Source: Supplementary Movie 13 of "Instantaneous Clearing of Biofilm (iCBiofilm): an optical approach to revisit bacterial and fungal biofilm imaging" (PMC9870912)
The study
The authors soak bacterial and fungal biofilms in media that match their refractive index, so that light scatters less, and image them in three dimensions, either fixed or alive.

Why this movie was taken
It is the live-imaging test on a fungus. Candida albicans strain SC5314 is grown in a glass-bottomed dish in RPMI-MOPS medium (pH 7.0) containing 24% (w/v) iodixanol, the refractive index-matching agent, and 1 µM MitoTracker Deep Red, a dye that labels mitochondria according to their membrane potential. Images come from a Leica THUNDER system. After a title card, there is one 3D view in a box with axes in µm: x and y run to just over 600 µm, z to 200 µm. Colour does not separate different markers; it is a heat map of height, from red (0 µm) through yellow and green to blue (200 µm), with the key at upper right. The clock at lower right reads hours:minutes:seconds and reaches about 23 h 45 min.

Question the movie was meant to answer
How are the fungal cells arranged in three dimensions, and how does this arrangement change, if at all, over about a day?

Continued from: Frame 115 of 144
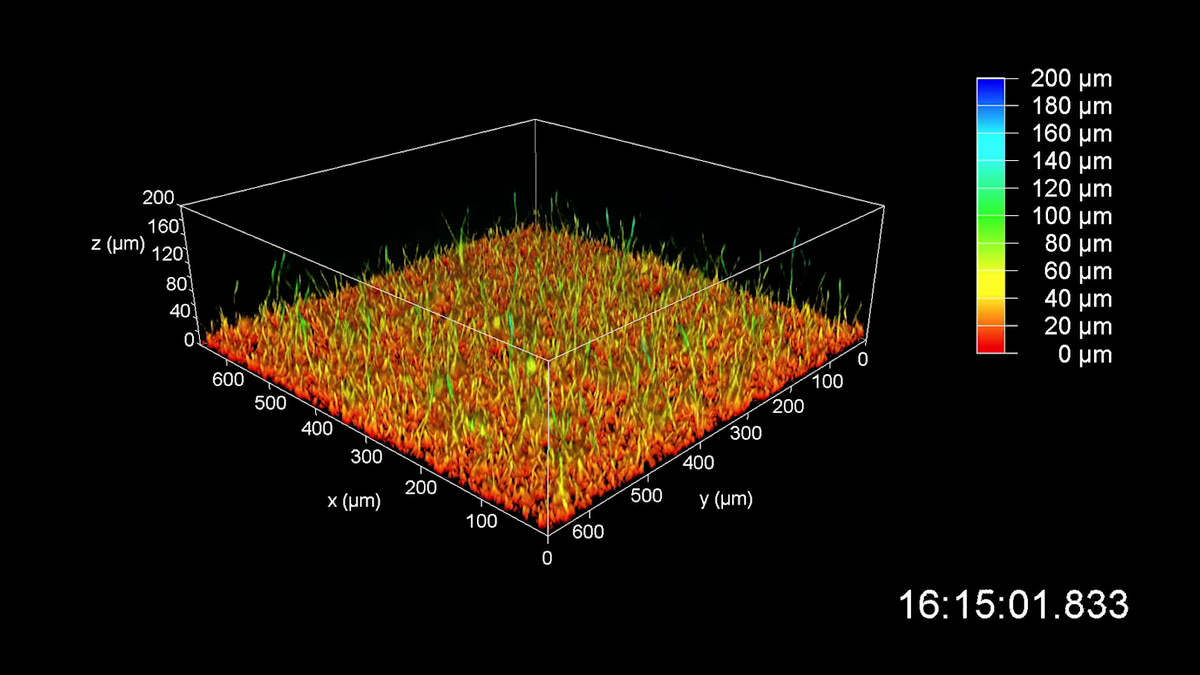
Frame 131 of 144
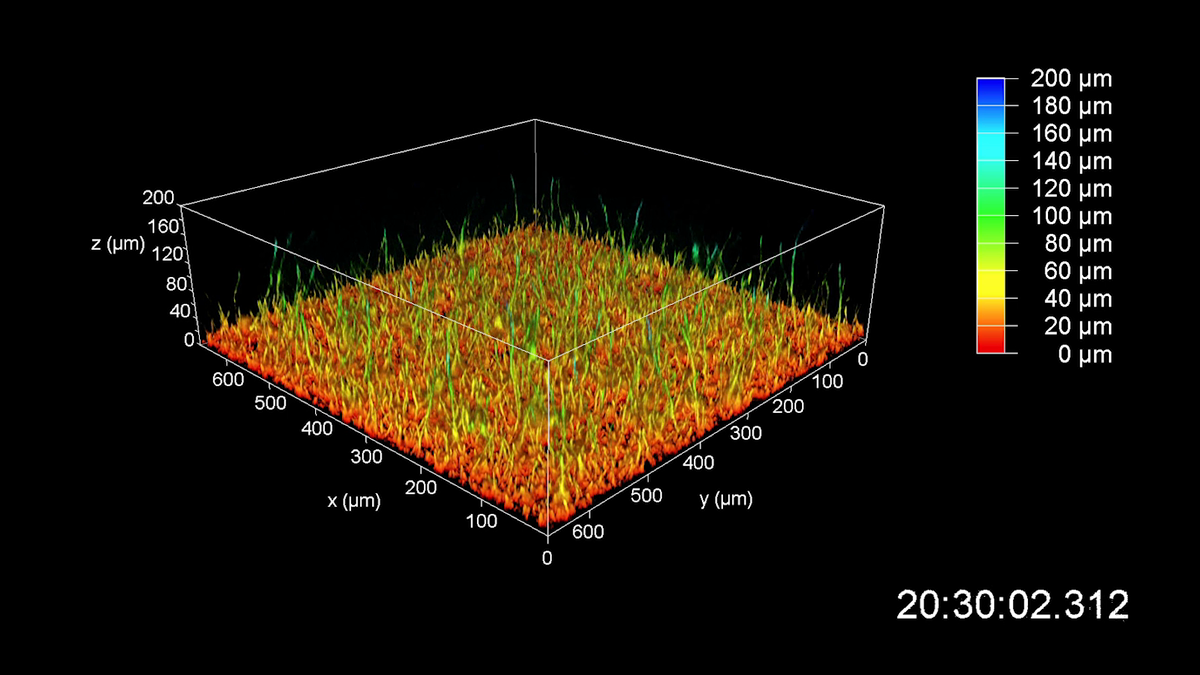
The leading hyphae are still extending at first, but they no longer keep one pace. Between 16 h 15 min and about 18 h 30 min the leaders I can follow gain roughly 5–10 µm per hour; after that several slow, to about 3–5 µm per hour in some, while others keep going. The brightest tips reach about 120–140 µm by 20 h 30 min, and one leader carries a thin, faint tip to about 180 µm by 18 h 15 min and higher after that, so the tallest filaments are approaching the 200 µm limit of the imaged depth. Below them more filaments rise through the middle heights: about one in four visible peaks stands above 60 µm, against one in six before. The base barely changes and stays MitoTracker-positive, so the cells that remain short are probably outcompeted or arrested rather than depolarised.

The larger compact body changes abruptly. At 17 h 30 min a cluster at a greater height overlies it, and from 17 h 45 min its labelled cells form an upright tuft reaching above its former top. A step this fast exceeds hyphal growth here, so a passing cluster probably struck it or joined it, although fine strands within the tuft could include later germination. The smaller body stays put. A new cluster lodges among tall hyphae near the far edge at 19 h and remains there, while others pass through, so tall filaments probably act as traps. Interlocking is still not evident.

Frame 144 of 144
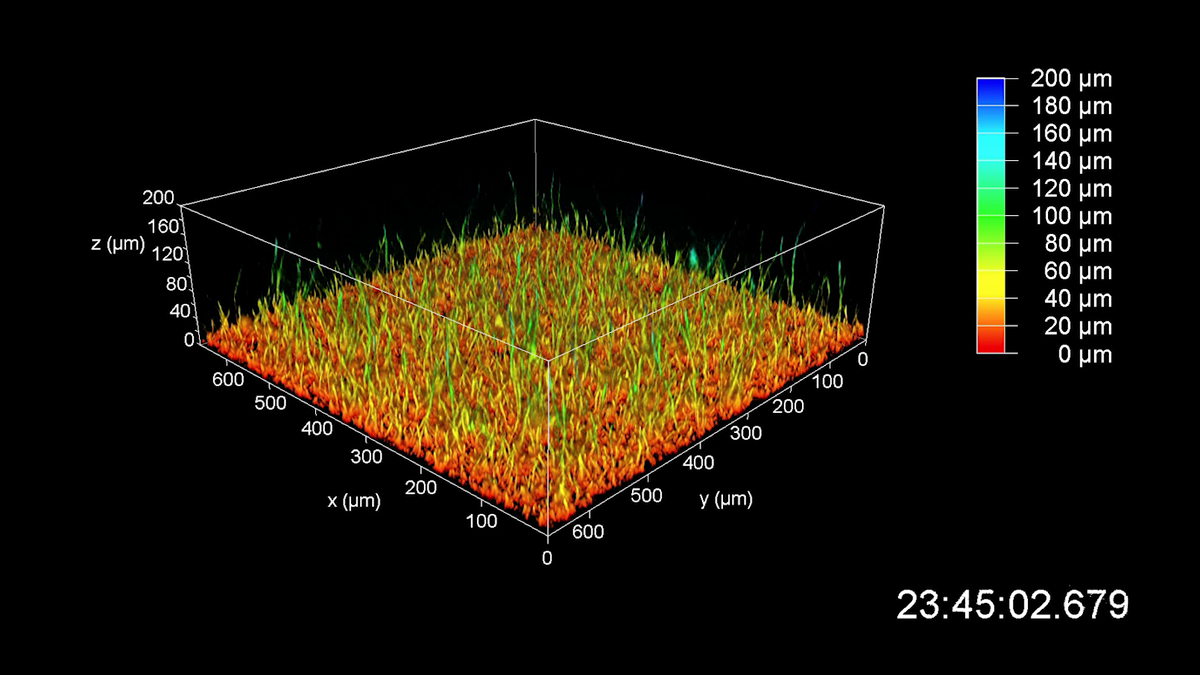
The biofilm ends the day by filling in more than gaining height. The brightest leaders stand at roughly 125–140 µm at 23 h 45 min and some have stopped gaining over the last three hours, whereas at least one still adds about 4–5 µm per hour and passes 160 µm. The tallest carries a faint tip to about 190–200 µm, the top of the imaged depth, and cannot be followed further. Meanwhile more filaments occupy the middle heights: about one in three visible peaks now lies above 60 µm, which suggests that later hyphae are still extending. Nutrient depletion or acidification could slow the leaders, but leaning and faint, thin tips would hide growth too.

MitoTracker still marks the base and hyphae, so widespread depolarisation is not evident. The cluster lodged near the far edge stays in place; at about 22 h it becomes brighter and its labelled mass sits some 10 µm higher in a single step, so another cluster may have joined it or it may have shifted. Others near 21 h 30 min and 22 h 45 min pass through, and the smaller body persists.

Over the day, anchored yeast became a dense basal layer bearing mostly upright hyphae of unequal length. Growth from fixed bases explains this better than lifting; a locked mesh never became evident.

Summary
Candida albicans builds this biofilm by anchoring cells to the glass and growing filaments away from it. At clock zero, rounded cells form a nearly confluent layer within about the lowest 20 µm. For roughly two hours they keep that form while shifting slightly, then from about 2 h 15 min they lengthen into upright projections, 20–35 µm high at 4 h, which are probably germ tubes. Some become hyphae, with leaders at about 40–60 µm at 8 h, 60–100 µm at 12 h 15 min and 100–140 µm at 16 h 15 min, a gain of about 6–12 µm per hour. Their bases stay in place, as expected if secretion adds wall at the tip. After about 18 h 30 min several leaders slow near 120–140 µm, while others pass 160 µm and one faint tip nears 200 µm, the top of the imaged depth; the middle heights fill in. MitoTracker marks both basal cells and hyphae to the end, so many cells evidently keep a mitochondrial membrane potential. Suspended clusters mostly pass through, but a few lodge among the hyphae.

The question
The movie answers the question partly. The arrangement clearly changes: a flat layer of cells (frame 51) gains short projections (frame 67), then becomes a dense base bearing mostly upright hyphae of unequal height (frames 99 to 144). The fixed positions of the base and mounds favour growth over lifting. The same kind of view of a staphylococcal biofilm from the study shows rounded clusters and no upright strands, so the strands are not made by the rendering. The movie does not resolve septa or branches, and one oblique view hides much of the interior, so whether hyphae interlock deep in the layer remains open. Matrix is unlabelled. Heights are estimates from the depth map; faint tips may be missed, and growth above 200 µm cannot be seen, so the final slowing is less certain than the earlier rise. In other work control hyphae extend at 15–22 µm per hour (PMC8546852); without a control lacking iodixanol and dye, the slower gain in height here cannot be assigned to a cause.

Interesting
First, the hyphae grow mostly upright and unequally. Crowding or an oxygen or nutrient gradient could steer them, while early germination could give leaders a lasting advantage. I am confident of the pattern, not the cause. Varying seeding density and oxygen, and tracking single cells from germination, would test this.

Second, drifting clusters lodge among the filaments. Four arrive at full size within a single 15 min step (6 h 15 min, 11 h 30 min, 12 h and 19 h), one of them around a hypha already standing there. Three then hold their place for hours, and one leaves by 13 h 30 min. The cluster caught at 12 h turns into an upright tuft just as another cluster overlies it at 17 h 30 min, which suggests collision or joining more than germination. I am confident of the lodging, moderately sure that hyphae do the trapping, and unsure whether trapped cells germinate. Adding differently labelled yeast, with adhesin mutants such as als3 or hwp1 as hosts, would test this.

Third, the basal layer stays labelled beneath the growing canopy, so severe depolarisation there seems unlikely. My confidence is low to moderate, because MitoTracker Deep Red can be retained after potential falls. A reversible potential dye, an uncoupler control and an oxygen sensor would settle it.

